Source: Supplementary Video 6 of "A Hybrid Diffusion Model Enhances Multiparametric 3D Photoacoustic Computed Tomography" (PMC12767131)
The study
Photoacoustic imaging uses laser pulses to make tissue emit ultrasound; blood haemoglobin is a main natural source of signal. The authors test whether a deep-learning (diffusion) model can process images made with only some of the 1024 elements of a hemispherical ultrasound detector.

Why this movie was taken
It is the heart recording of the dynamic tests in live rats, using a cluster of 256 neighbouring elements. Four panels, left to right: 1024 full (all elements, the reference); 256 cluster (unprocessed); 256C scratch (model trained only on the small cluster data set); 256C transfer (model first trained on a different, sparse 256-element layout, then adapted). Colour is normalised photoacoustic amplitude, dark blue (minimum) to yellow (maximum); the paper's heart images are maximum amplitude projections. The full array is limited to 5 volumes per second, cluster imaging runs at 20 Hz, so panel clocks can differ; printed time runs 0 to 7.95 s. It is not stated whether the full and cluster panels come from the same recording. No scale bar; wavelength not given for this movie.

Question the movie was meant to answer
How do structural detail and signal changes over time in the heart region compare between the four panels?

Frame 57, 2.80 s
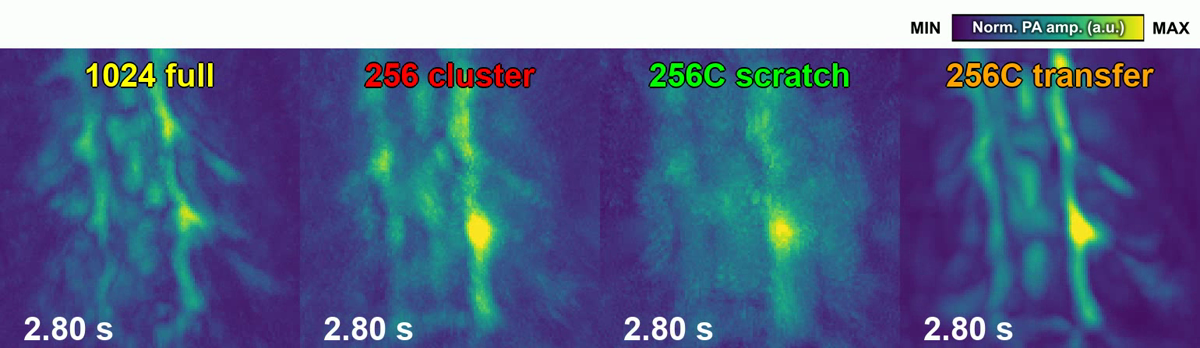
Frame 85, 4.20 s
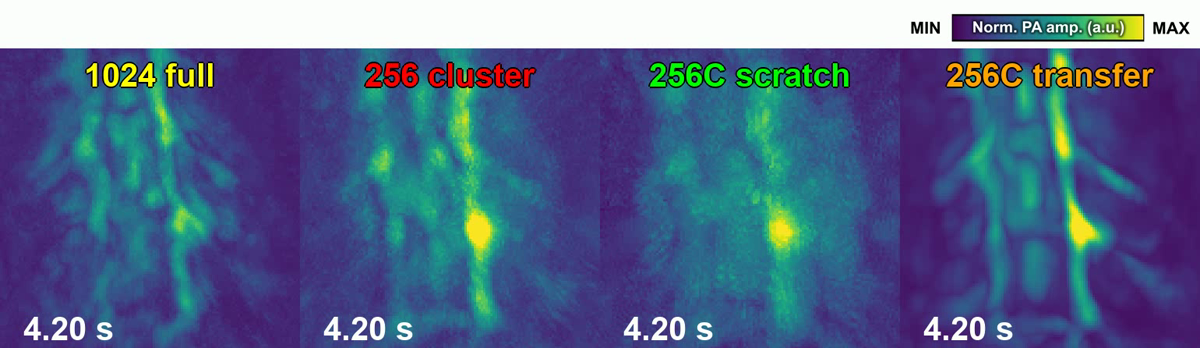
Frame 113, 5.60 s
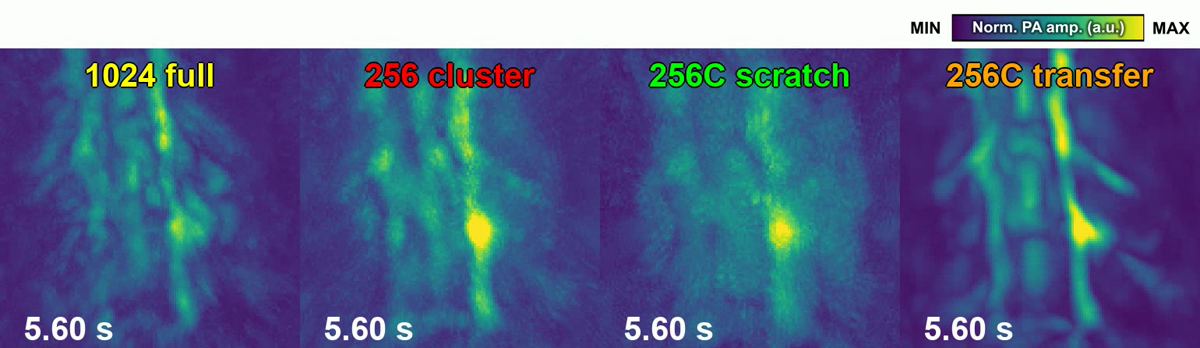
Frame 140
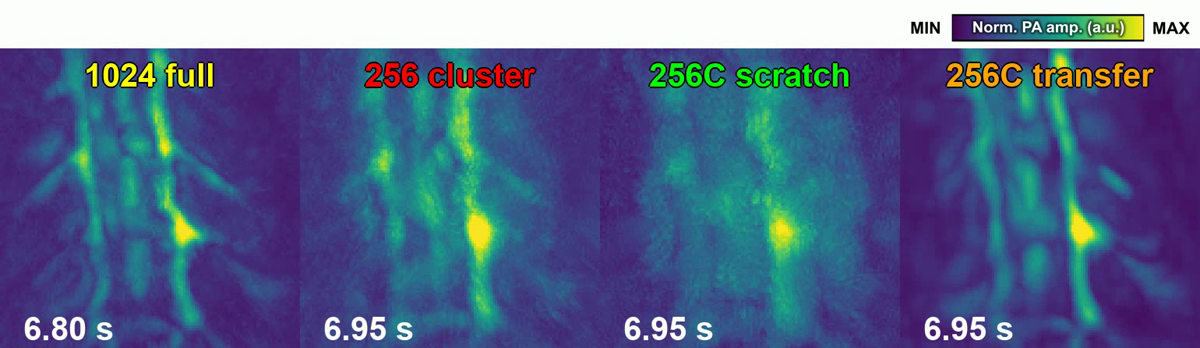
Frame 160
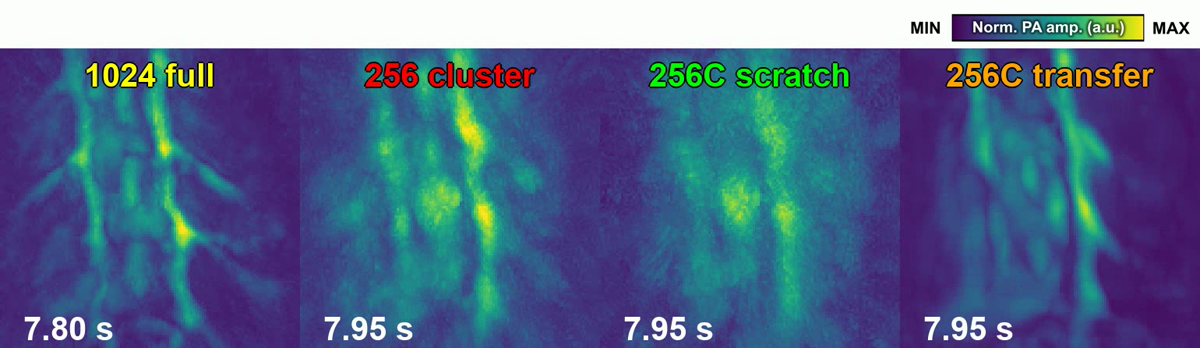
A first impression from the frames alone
The transfer panel has slow episodes of branch detachment and vessel dimming about 4 s apart, probably the aliased heartbeat. In patch-off volumes near 0-1.8 s and 4.0-6.0 s, the transfer panel shows a bright upper main vessel with the side branch attached or nearly so. In patch-off volumes near 2.7-3.0 s and 6.8-7.25 s the vessel is dimmer and the branch is often a detached island. The cluster vessel does not change comparably. A 152 ms beat drifts about 2 ms per three samples at 20 Hz, so sampling phase should repeat about every 3.8 s, close to the spacing of the two episodes. The model probably turns a slightly different cardiac phase into a large apparent anatomical change. A viewer could mistake this for slow vasomotion.

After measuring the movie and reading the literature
AI model redraws a chest vessel every heartbeat
In one AI-processed rat heart movie, a chest vessel seems to dim and lose a side branch in three short spells tied to the point in the heartbeat at which each picture was taken, and a second AI reconstruction that appears to come from the same detector recording does not lose the branch in those pictures.

The decisive experiment, re-running the models on altered inputs, could not be done, and no simultaneous full-array picture exists. What follows is what the movies show; the cause is inferred.

The vessel beside the heart looks like an internal thoracic vessel with intercostal branches (inference; such vessels are labelled in PMC9807634). A branch of this kind should not detach and rejoin within a second.

In the 256C transfer panel it seems to. In 11 patch-off frames the bridge to the upper branch falls to 0.64 of its usual relative brightness and the upper vessel to 0.88, while the branch body stays the same. Grouping by fitted heartbeat phase instead of by eye gives 0.67 and 0.91. The first reader's timing was wrong: there are three spells about 2 s apart, the middle one inside a stretch called bright, and little power near 4 s. In the third spell the vessel itself hardly dims (0.96).

The spells belong to one part of the beat. Phase was fitted from the cluster and scratch panels, and all 11 frames fall at 0.62-0.67; two other frames in that range show nothing. Detachment is not unique to that phase: half of the low-ratio frames lie elsewhere, mostly near 0.3. The raw cluster also changes, by 4-9%, contrary to the first reading.

The 128-cluster heart movie is the useful control. Its full panel is identical and its cluster panel matches frame by frame, so it very probably comes from the same laser shots (node correlation 0.96). In the three spells its branch stays at 1.03, 1.01 and 0.97 of normal. It is not flawless: it has its own weak-branch phase near 0.2-0.3, and its vessel dims by 7% in the second spell.

The clearest contradiction is in the ordinary beat. The 256 transfer vessel is dimmer when the central patch is on in 39 of 40 beats. The raw 256 input does this in 7 of 40, the raw 128 input in 8 and the 128 transfer in 4; the two models oppose each other in 35 of 40. The 256 model therefore inverts the modulation present in its own input.

I conclude that a phase-dependent reconstruction error is the best explanation (about 80%), in one recording of one rat. A regular 3.8 s alias is not supported, since residue changes and shifts around breaths break it.

Figure 5c plots only one boxed node, for 128 elements; Figure 1d is schematic; the images of S9 and S10 could not be opened. False structure from small perturbations is already a known hazard (PMC8673588), so the value is as a caution.

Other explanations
Real chest-wall or vessel motion shown faithfully by the 256 model: about 10%. For: raw input changes 4-9% with phase; both models weaken the branch near phase 0.2-0.3. Against: in 39 of 40 beats the 256 vessel is dimmer patch-on, while raw input is brighter in about 33 of 40; no detachment in 3 of 3 episodes in the 128 model.
Constant beat aliased to about 4 s: about 5%. For: 20 Hz sampling of a 6.55 Hz beat steps slowly through phase. Against: three episodes about 2 s apart, little power near 4 s.
Vasomotion or flow change: under 3%. Against: phase-locked onset, small raw change, absent detachment in the 128 model.
Breathing as direct cause: under 5%. For: two of three episodes follow a breath. Against: frames 92-98 precede one, and breaths remove the branch body, which the episodes do not.
Random model noise or compression: under 3%. Against: consecutive patch-off frames agree and vessel brightness is predicted out of sample.

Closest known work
PMC8673588 (opened, passages), nearest: says learned reconstruction can turn small measurement perturbations into large differences and false structures; numerical studies. Left as new: an in vivo instance in which heartbeat phase is the perturbation and two models from one recording disagree in sign (35 of 40 beats).
PMC9811490 DL-PACT (opened, passages): 256-element cluster rat heart at 20 Hz with a U-net; boxed heart signal agrees with PPG; no phase-dependent false anatomy in passages read.
PMC9807634 (opened, passages): ECG-binned rat heart PACT; labels internal thoracic and intercostal vessels; no learned reconstruction in passages read.
PMC6230988 (opened, passages): respiration aliased into slow signal in rat fMRI; same sampling trap, no network.
PMC7750172 (not opened; search abstract): uncertainty of network predictions for photoacoustic visibility artefacts, leaf-skeleton samples.

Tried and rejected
4 s period. Breathing as direct cause. Crude phase proxy from neighbouring patch brightness: only r=-0.36 with vessel brightness over all phases; replaced by per-interval harmonic fit. 'Cluster does not change': it falls 4-9%. 'Detachment only in one phase window': rejected, half of the low-ratio frames lie elsewhere. 'The 128 model is unaffected': rejected, it has its own weak-branch phase. Repeated cluster frames: none. s003 and s005: opened, not measured.

